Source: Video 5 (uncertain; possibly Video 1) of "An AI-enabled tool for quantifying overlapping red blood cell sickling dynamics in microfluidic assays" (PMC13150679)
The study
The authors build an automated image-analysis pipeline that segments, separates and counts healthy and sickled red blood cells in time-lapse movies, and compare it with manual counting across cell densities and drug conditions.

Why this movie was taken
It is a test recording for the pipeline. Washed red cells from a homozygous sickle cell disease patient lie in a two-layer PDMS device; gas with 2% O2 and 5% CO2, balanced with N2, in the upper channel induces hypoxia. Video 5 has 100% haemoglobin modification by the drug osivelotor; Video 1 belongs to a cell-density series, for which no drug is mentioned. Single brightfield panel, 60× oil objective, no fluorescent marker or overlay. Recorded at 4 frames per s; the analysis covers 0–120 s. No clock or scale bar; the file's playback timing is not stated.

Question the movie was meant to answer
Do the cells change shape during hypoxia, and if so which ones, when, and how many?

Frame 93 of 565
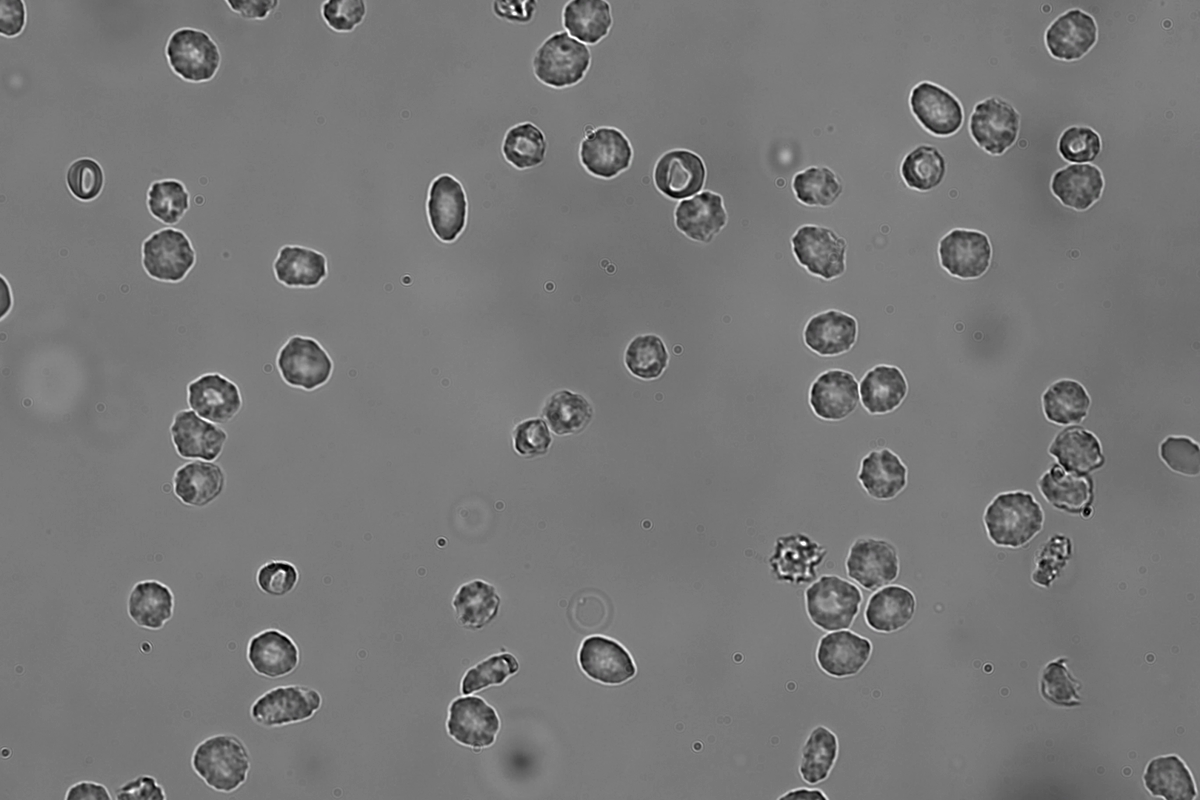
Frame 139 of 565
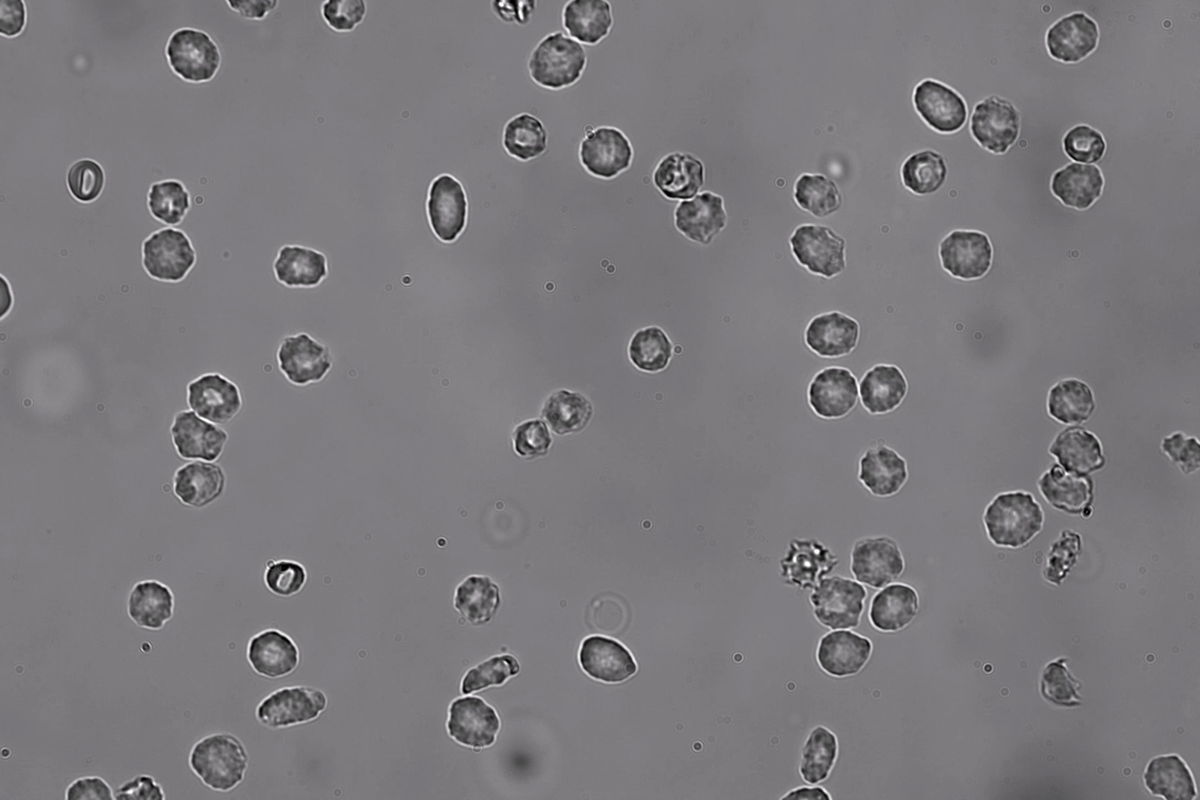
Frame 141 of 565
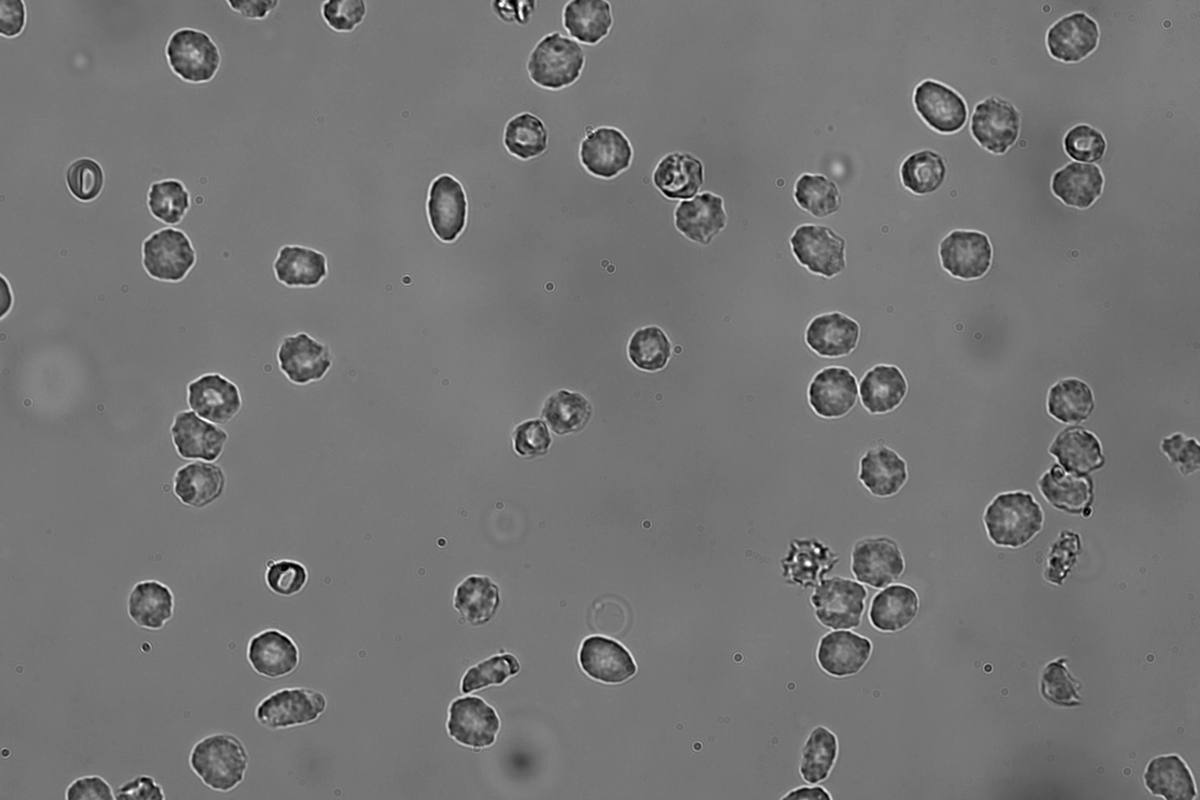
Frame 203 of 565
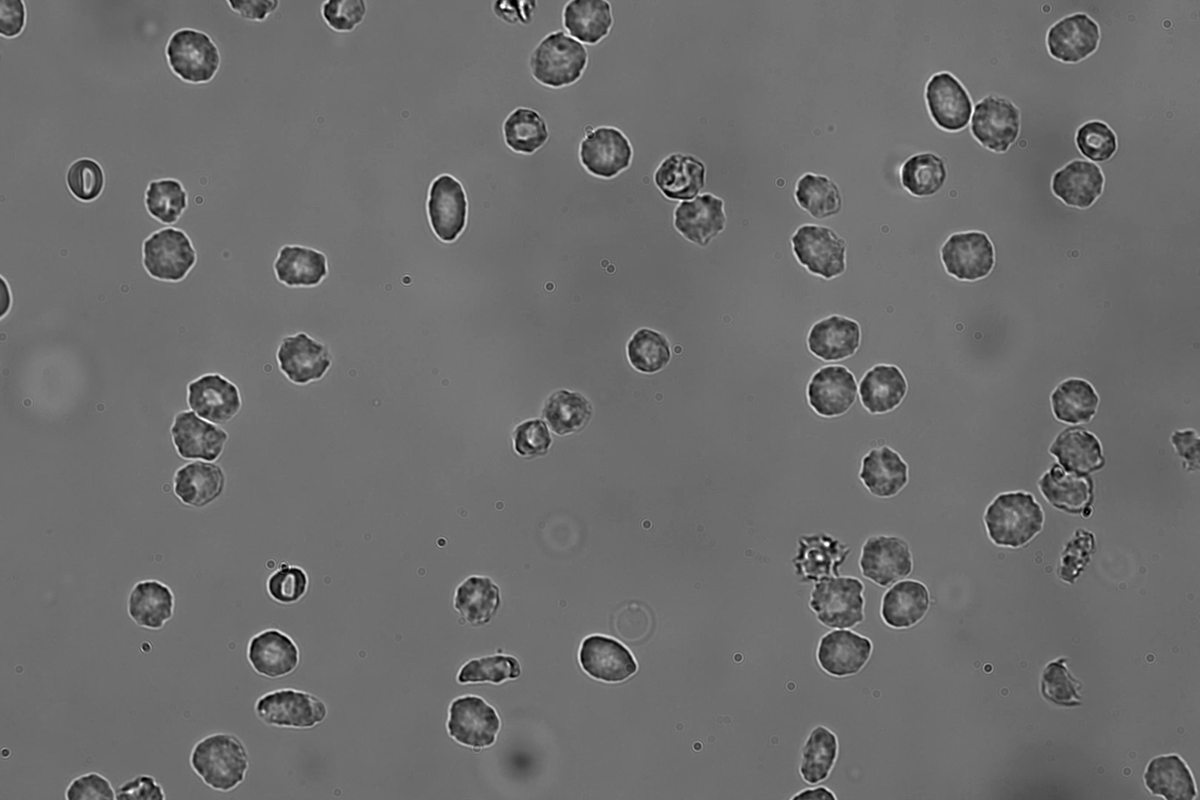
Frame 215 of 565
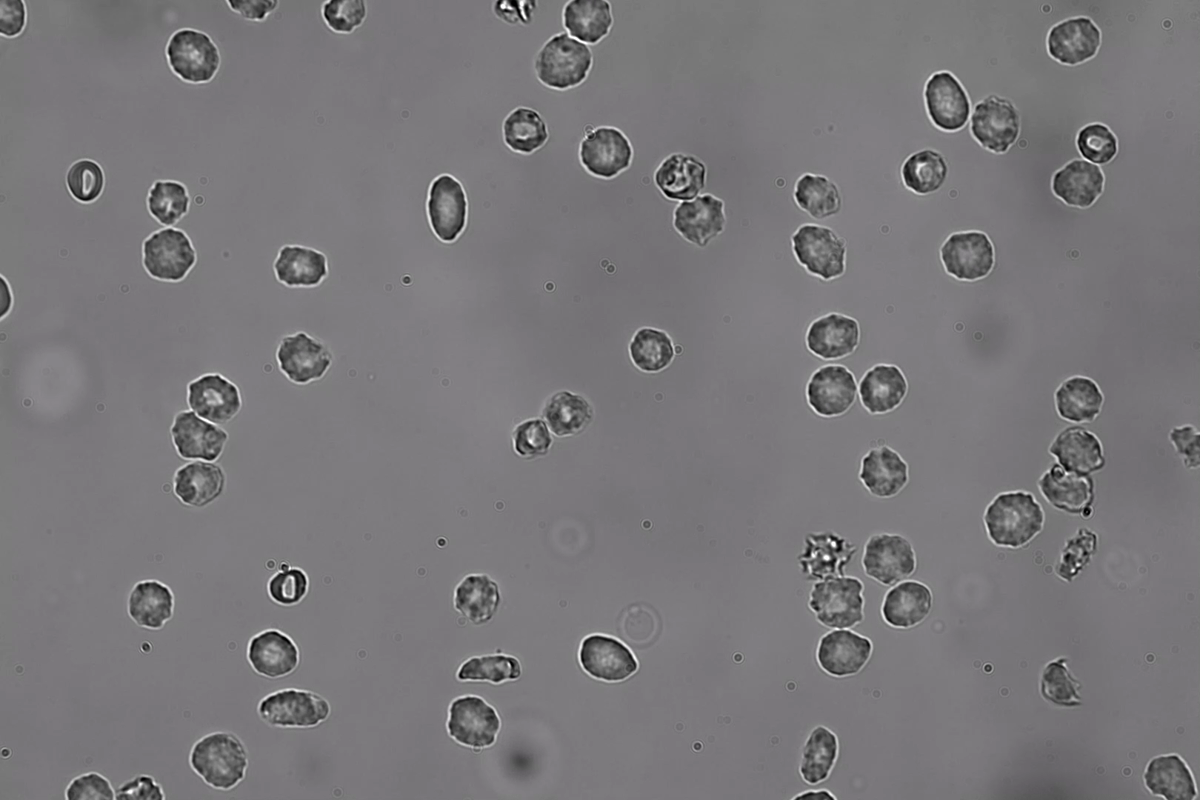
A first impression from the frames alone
Late-sickling cells form coarser, more deeply lobed shapes than early-sickling neighbours in the same field. Seen: the early cluster cell turns finely mottled and keeps an almost round edge until recovery. The late large disc touching the same group becomes square and deeply scalloped. The edge oval becomes strongly lobed and the late ringed disc breaks into a few large patches. Known: the number of haemoglobin S fibre domains depends on nucleation rate relative to growth, and fast deoxygenation gives many small domains. Inference: the final texture may be a frozen record of each cell's own nucleation rate, so one plateau image could partly reveal its delay. Notes 2 and 3 mention few nuclei in slow cells, but not a texture-delay relation across the population. Cell size, flatness and initial shape are confounders.

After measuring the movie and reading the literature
Slower-sickling red cells tend toward more jagged outlines
Sickle red cells that change shape later as oxygen falls tend to end up with a more jagged outline than cells that change first, but with many exceptions, with no consistent difference in internal graininess, and a link between delay and final shape was already known.

The decisive tests, repeat hypoxia cycles, other gas rates and polarised-light counts of fibre domains, cannot be run on these files, so the proposed cause is untested.

What is seen is a tendency in the cell outline. In the cluster of four, the first disc to convert stays nearly round, while the large disc that converts about 40 frames later becomes scalloped and squarish. Across five movies under a strict filter, 22 of 34 of the slowest quarter have above-median lobing against 12 of 34 of the fastest quarter; in this movie it is 4 of 5 against 2 of 5, and in s005 12 of 17 against 5 of 17. Correlations with delay are 0.57 here (n=20; 0.41, p=0.08, after adjustment) and 0.52 in s005 (n=68). In the other three movies the raw strict correlation is not significant, and the adjusted ones in s004 and s006 rest on ten and nine cells. With looser selection the trend here is weaker (0.38, n=33) and fades without the slowest 15% (0.16). Only s005 holds under every filter. Once set, a cell's lobing stays: early and later values agree at 0.91-0.94.

Coarser texture in late cells is not established. In the reader's own pair the early cell has the longer texture length. Texture length rises with delay in s005, and here only after adjustment under the strict filter; it is opposite in s006 and flat or mixed elsewhere. The measures are close to the optical limit, and some late s005 cells plainly divide into a few large sectors, so a domain-number relation is not excluded.

Few large fibre domains in slowly nucleating cells would explain the lobes, but so would more spare membrane in less dense cells; starting darkness, a poor stand-in for haemoglobin concentration, did not predict delay in this movie or s005.

The source paper counts healthy and sickled cells only (Figs 4-7, S1 and text). A link between delay and shape class is known: an earlier model uses mean delays of 8.7 s for granular, 19.8 s for elongated and 23.6 s for classic sickle cells (PMC5367819). What is left is a graded version within round cells in two recordings, too scattered to read one cell's delay from one picture.

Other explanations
(1) Membrane and geometry: fast dense cells have less spare membrane and a stiffer interior, so cannot lobe. For: same pattern expected. Against: effect survives controls for projected area, starting outline and darkness, but thickness and haemoglobin concentration were not measured, so not excluded. About 0.22.
(2) Segmentation, outliers or selection. For: strict filtering keeps 131 of 241 cells and removes raw significance in s003, s004, s006; main fades without the slowest 15%; the montage shows an unconverted smooth cell and ring cells among the loose s005 set. Against: s005 holds under every filter, including without its slowest 15% (strict rho 0.49); baselines equal. About 0.13.
(3) Oxygen still falling while cells convert. Against: deeper hypoxia should speed nucleation and make finer cells; position control does not remove the effect. Oxygen at the cells was not measured. About 0.07.
(4) Time since conversion. Against: time-matched windows, lobing does not grow. About 0.03.

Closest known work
PMC5367819 (opened, keyword passages), nearest: sets mean delay times of about 8.7, 19.8 and 23.6 s for granular, elongated and classic sickle shapes from earlier microfluidic and in vivo measurements. Same: short delay goes with granular shape, long delay with strong distortion, at 2% O2. Left as new: only a graded edge-lobing trend among round cells of one field, and its persistence after conversion.
PMC11008125 (opened, keyword passages): same group; single-cell shape factors and unequal sickling times; cites that morphology depends on deoxygenation rate. No delay-shape correlation in the passages read.
PMC11981452 (search listing only): nucleation review.
The original kinetics study behind the delays was searched for and not found in this library; older single-cell work on haemoglobin concentration and domain number is recalled, not opened. Either could remove what is left.

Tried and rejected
Background-percentile segmentation leaked into shaded regions, replaced; mask contours leaked at halos, replaced by gradient-refined contours; dense movies failed at first and were redone, with few usable cells. An earlier selection gave lobing main 0.58 (n=21), s003 0.31 n.s. (n=26), s005 0.66 (n=76). My first summary treated the effect as repeating in all movies; the strict filter narrows that to main and s005. Late coarser texture was tested by correlation length, wavelength and grain density: mixed signs across movies and filters.

